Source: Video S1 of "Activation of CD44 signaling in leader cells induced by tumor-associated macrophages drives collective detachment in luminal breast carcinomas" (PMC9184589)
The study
The authors sort primary cancer cells (EpCAM+/CD45-) and tumour-associated macrophages from mammary tumours of MMTV-PyMT mice, let the cancer cells aggregate into multicellular clusters in ultra-low attachment plates, place the clusters in or on collagen-I/Matrigel gel, and film them with or without macrophages to test what the macrophages do to cluster behaviour.

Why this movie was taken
It is the condition without macrophages, to be compared with a matching movie of clusters plus macrophages. The cancer cells carry no stated fluorescent label; the view is a single greyscale panel that looks like transmitted light. In the companion movie macrophages are pre-stained red (Vybrant CM-DiI); none are expected here. The film covers 18 h to 36 h of culture in 37 frames, which fits the stated interval of about 30 min. No scale bar or clock is visible. Whether the cluster is embedded in the gel (3D) or lies on top of it (top-3D) is not stated for this movie.

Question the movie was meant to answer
How do the shape, outline and area of a cancer cell cluster without macrophages behave over this period, and do any cells leave it?

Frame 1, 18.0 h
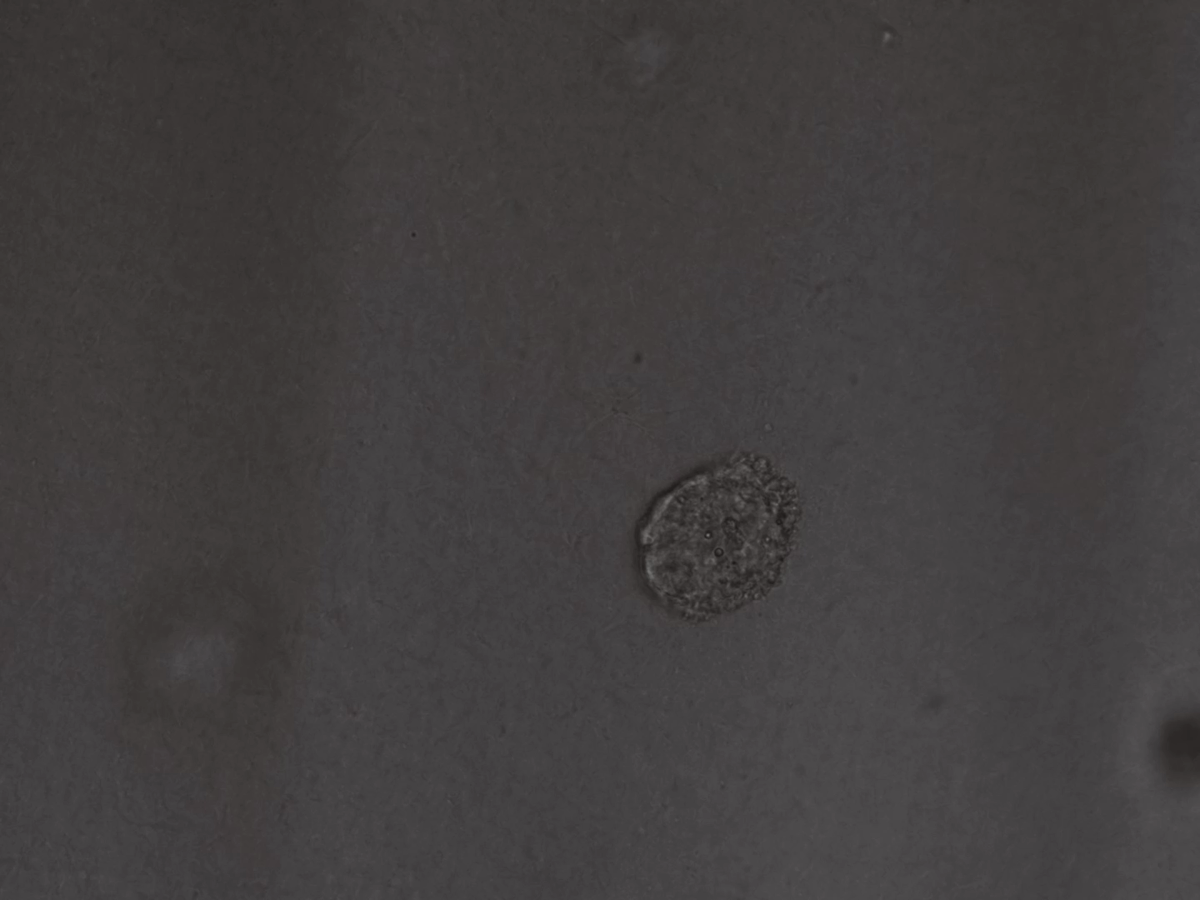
The system is a compact aggregate of primary mammary carcinoma cells, driven by the PyMT oncogene, which signals through Src, PI3K and Ras pathways. In luminal tumours of this model, E-cadherin junctions coupled to cortical actomyosin generally hold such cells together and round up the group, while integrins let border cells grip collagen and the laminin-rich Matrigel. Whether cells stay, push out as strands or leave depends on the balance between cohesion and matrix traction. With no macrophages added, this movie tests what the carcinoma cells do on their own, without macrophage-derived growth factors, proteases or contacts.

After 18 h of culture the cells form one cohesive, slightly oval cluster, so dense that individual cell borders cannot be resolved. One flank has a smooth, continuous edge, as expected where surface cells are tightly joined and under tension. The opposite flank is granular, with small rounded bumps; these may be loosely packed cells, blebs or dying-cell fragments, which transmitted light cannot separate. No protrusive strand reaches into the gel, and no detached cell is recognisable around the cluster; the close-up shows only matrix and a blurred object at another depth. Cohesion therefore appears to prevail, though one frame cannot show whether the border is moving.

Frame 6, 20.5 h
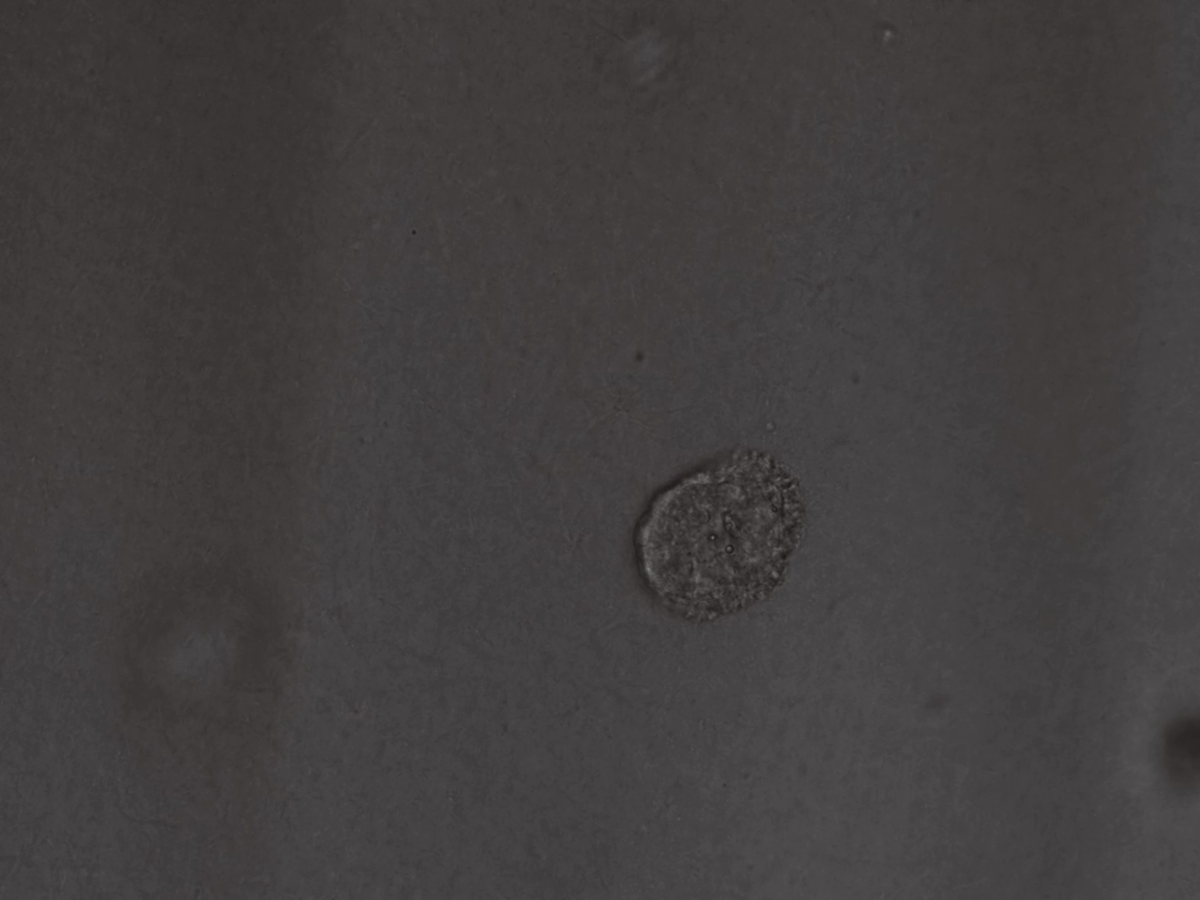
The cluster holds together and drifts only slightly with its surroundings for two and a half hours, while its outline enlarges by about 3%, barely more than the tracing error. On the smooth flank, the indentation present at 18 h becomes shallower, leaving only a faint break in the rim. That fits surface cells tightening their junctions and contracting a shared actomyosin cortex, which minimises exposed surface as surface tension does, though a slight tilt or focus change could also hide so small a notch.

Within the mass, the fine grain changes from frame to frame, and an elongated dark-rimmed body near the centre changes shape. Two small ringed bodies beside it, perhaps vacuoles or dying-cell remnants, keep their spacing. Any movement of cells or their contents is therefore local, without net displacement of the group, and single cells cannot be followed. The opposite flank stays bumpy, and its bumps neither lengthen into strands nor come free. So far, without macrophages, cohesion outweighs any traction on the matrix.

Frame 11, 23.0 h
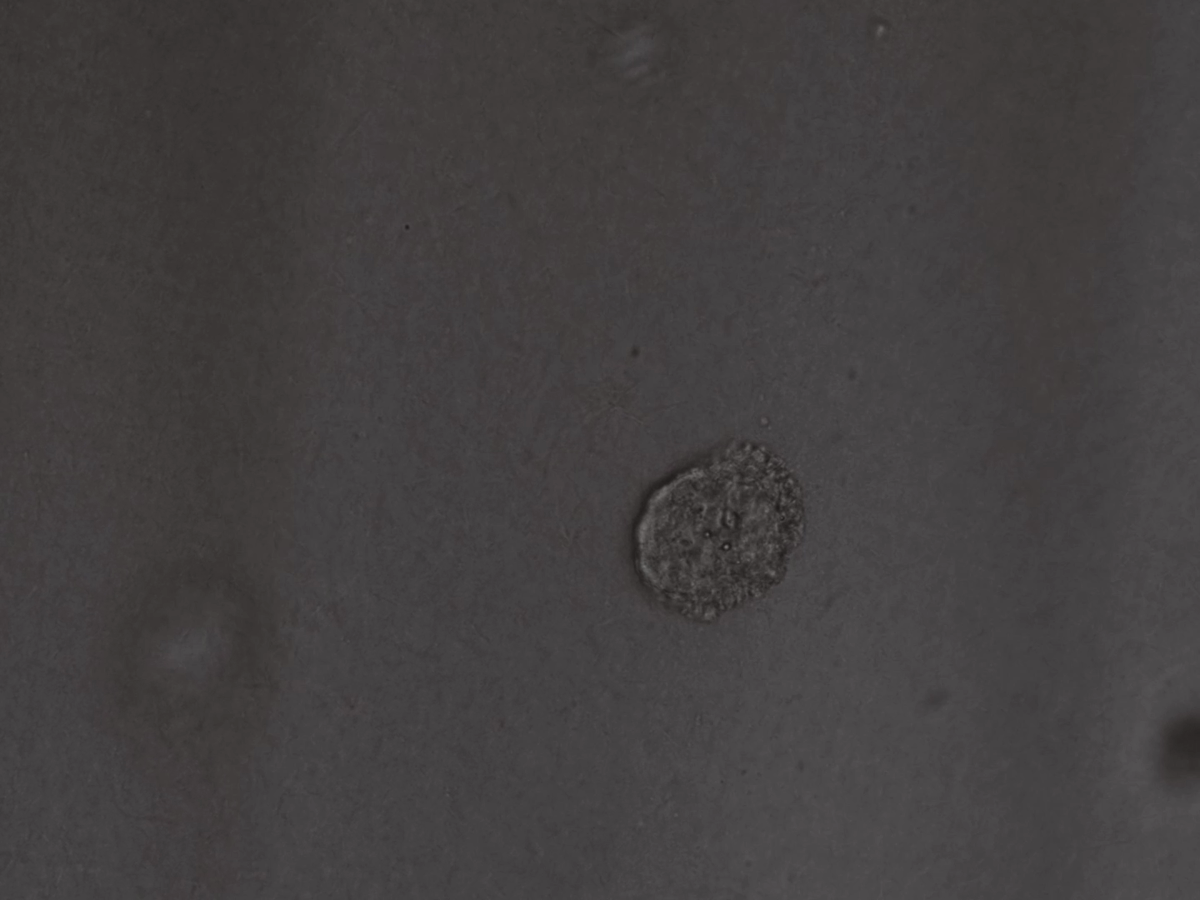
The cluster remains one cohesive body but is now slowly enlarging on its granular side. Its outline gains about 4% in area over these two and a half hours beyond the slight stretch of the gel, and nearly all of the gain lies along the granular flank, while the smooth flank stays where it was. Small rounded bumps stand prouder at both ends of the granular flank by 23 h, and some begin to point outward. Surface cells may be loosening, blebbing or starting to protrude there; the bumps are too short to show which, and none tapers into a process pulling on collagen. The smooth flank keeps its even curve, consistent with sustained junctional and cortical tension there.

The two small ringed bodies inside the mass still hold their places relative to each other and to the cluster. No cell is seen leaving. The small speck just outside the border was already there, moves with the gel and stays apart, although the border has come slightly nearer to it.

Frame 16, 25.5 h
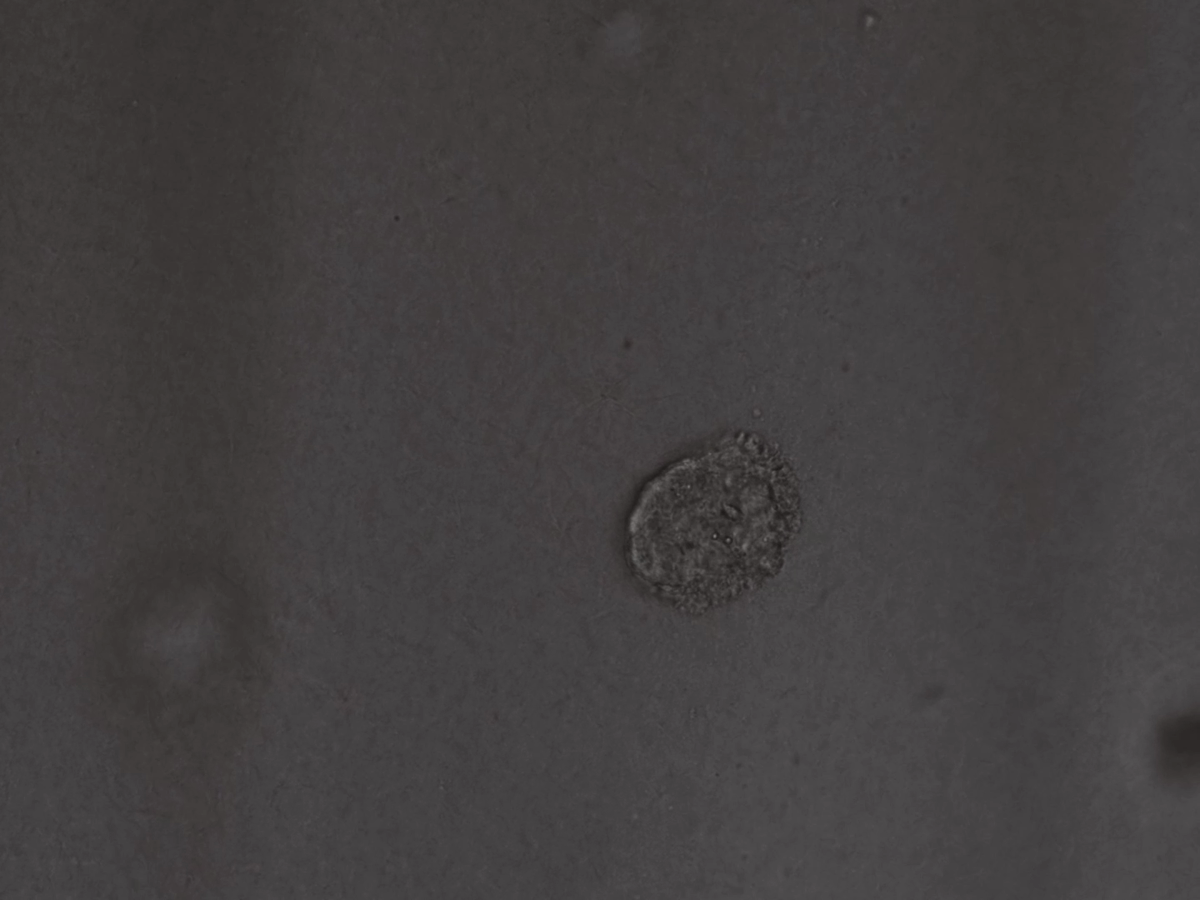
The cluster still holds together, but its interior is now visibly mobile. Two small ringed bodies near the centre, until now evenly spaced, draw closer to roughly three-fifths of their earlier separation, most of it in the last half hour, and an elongated dark-rimmed body beside them tilts. All three also lie slightly nearer the granular flank, while the smooth rim keeps its place. Slow cell rearrangement inside intact junctions could carry them, as could a slight roll of the whole cluster; if they are vacuoles, they may simply move within cells.

At the border, the granular flank has become more uneven, with prouder, more outward-pointing bumps where it meets the smooth flank and a further gain of a few percent in outline. This suggests weaker cortical tension, looser surface cells or early protrusion there, but none extends as a strand or detaches. The cluster and surrounding specks drift together, so it is not migrating through the gel. Without macrophages, internal activity has not yet become invasion.

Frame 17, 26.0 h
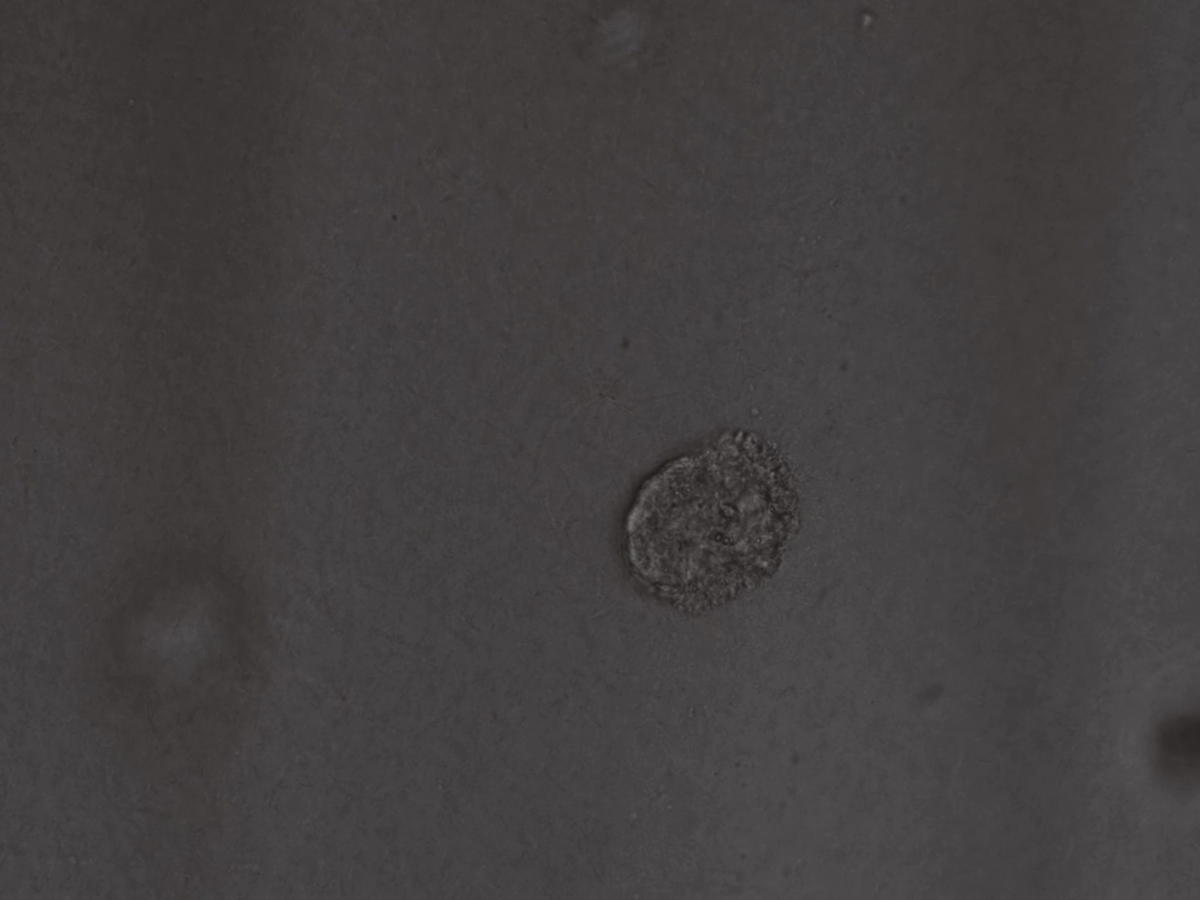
The cluster's border is essentially static over this half hour, while slow movement continues inside it. The two small ringed bodies close in further, to roughly two-thirds of their last separation. Most of that comes from one body approaching the other, while the second body and the elongated one beside them nearly hold their places in the cluster. Such unequal movement makes a roll of the whole cluster, which I offered earlier, less likely. It fits local transport better, probably vacuoles or engulfed debris shifting within a cell, or neighbouring cells sliding while still joined. Both bodies also turn from bright-centred to dark, but a small focus shift could do this, so it does not show a change in their contents.

The smooth rim keeps its curve and the granular flank its short bumps, with no measurable outward gain. No strand forms and no cell leaves, so cohesion still contains this internal activity without macrophages.

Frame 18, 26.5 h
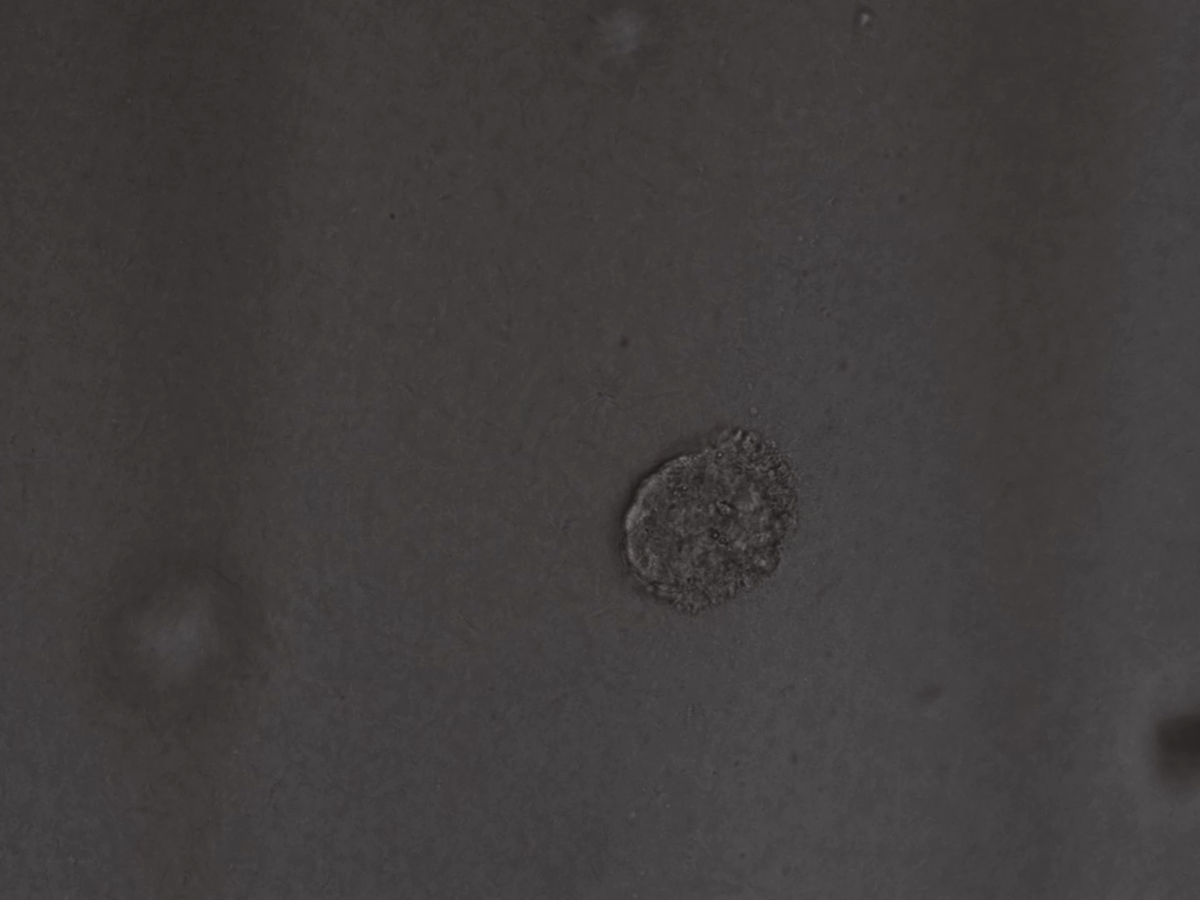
The cluster keeps its shape and its hold on its surroundings over this half hour, with cohesion still dominant. The smooth rim and the granular flank match their previous outlines once the small drift shared with nearby specks is discounted, and no strand or departing cell appears.

Inside, the two ringed bodies stop converging and stay side by side as separate rings, with only a slight change in the angle between them. Their approach was therefore a brief local movement rather than a steady flow of cells. They could be vacuoles or engulfed debris now lying close together, but they have not visibly fused.

Two more small ringed bodies stand out toward the smooth flank. One belongs to a small group that was already visible there an hour ago; only the one close to where this flank meets the granular border is newly distinct. A slight focus change could have revealed it, so this is not evidence of increasing cell death.

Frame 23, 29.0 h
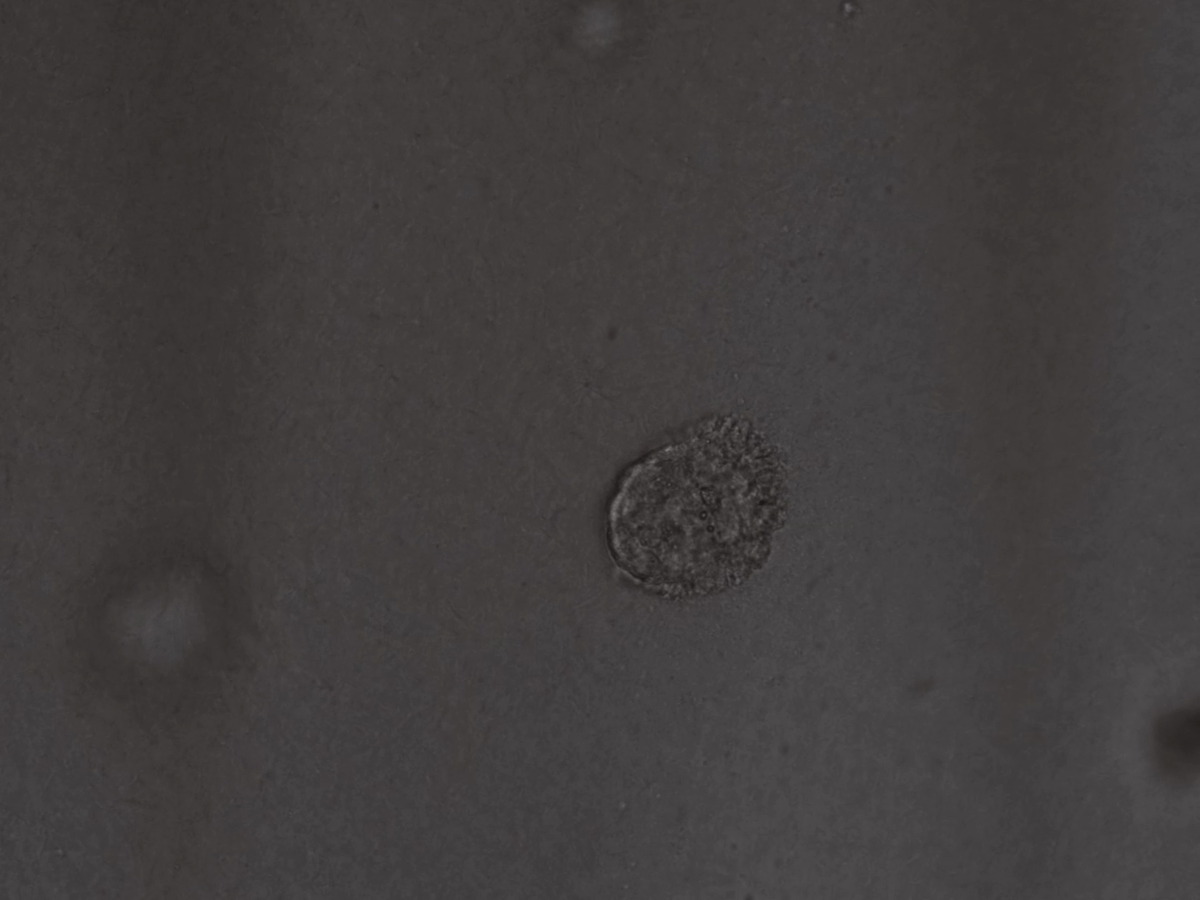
The cluster's two flanks are now behaving differently: cells or cell processes at one end of the granular flank are taking on an outward orientation, while the smooth flank stays sealed. The rounded bumps there become a fringe of short, closely packed ridges pointing away from the centre, most clearly aligned around 27.5–28 h and still present at 29 h. The opposite end of the flank loses the weaker outward alignment it had earlier. Outward alignment suggests border cells polarising and extending actin-rich protrusions to grip the matrix, so my earlier reading of loose cells or blebs now looks less complete. Blebs sharpened by a small focus change remain possible.

The fringe is short relative to the cluster, and the outline gains roughly another 5%, bringing it to about a fifth larger than at 18 h. The smooth rim keeps its curve, probably held by junctional and cortical tension. Inside, the two ringed bodies that had come together separate again by 27 h and stay apart, one beside the elongated body, so they had neither fused nor become bound. No multicellular strand forms and no cell leaves; without macrophages, protrusive activity may be starting, but cohesion contains it.

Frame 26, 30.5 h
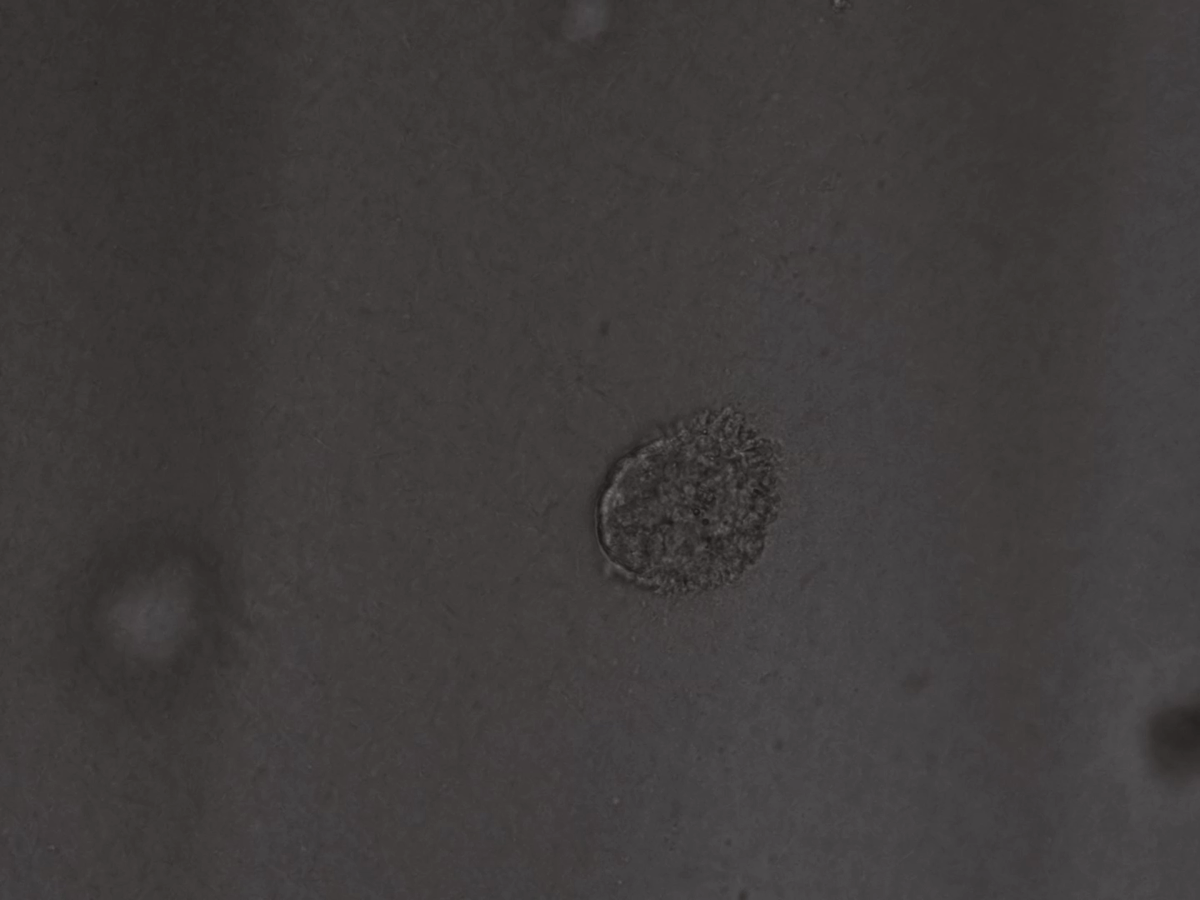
The border cells keep their outward-pointing fringe through this hour and a half without turning it into invasion. The short ridges persist in every frame at the end of the granular flank where they first appeared and reach slightly deeper into the border, though their alignment is no stronger than before. Persistence favours actin-supported protrusions over blebs, which in other cells usually retract within minutes, though frames half an hour apart could miss blebs being replaced. A few ridges now also show where this flank meets the smooth rim, so the active border may be creeping along the edge.

The rest of the smooth rim stays continuous, apart from a small bump at its other end. The outline gains roughly another 4%, mainly on the granular flank, and is about a quarter larger than at 18 h, so the border is advancing slowly as a broad front while the body moves only with the gel. The two central ringed bodies remain in place and apart, but one darkens and loses its bright centre, which a focus shift could cause. No strand forms and no cell leaves.

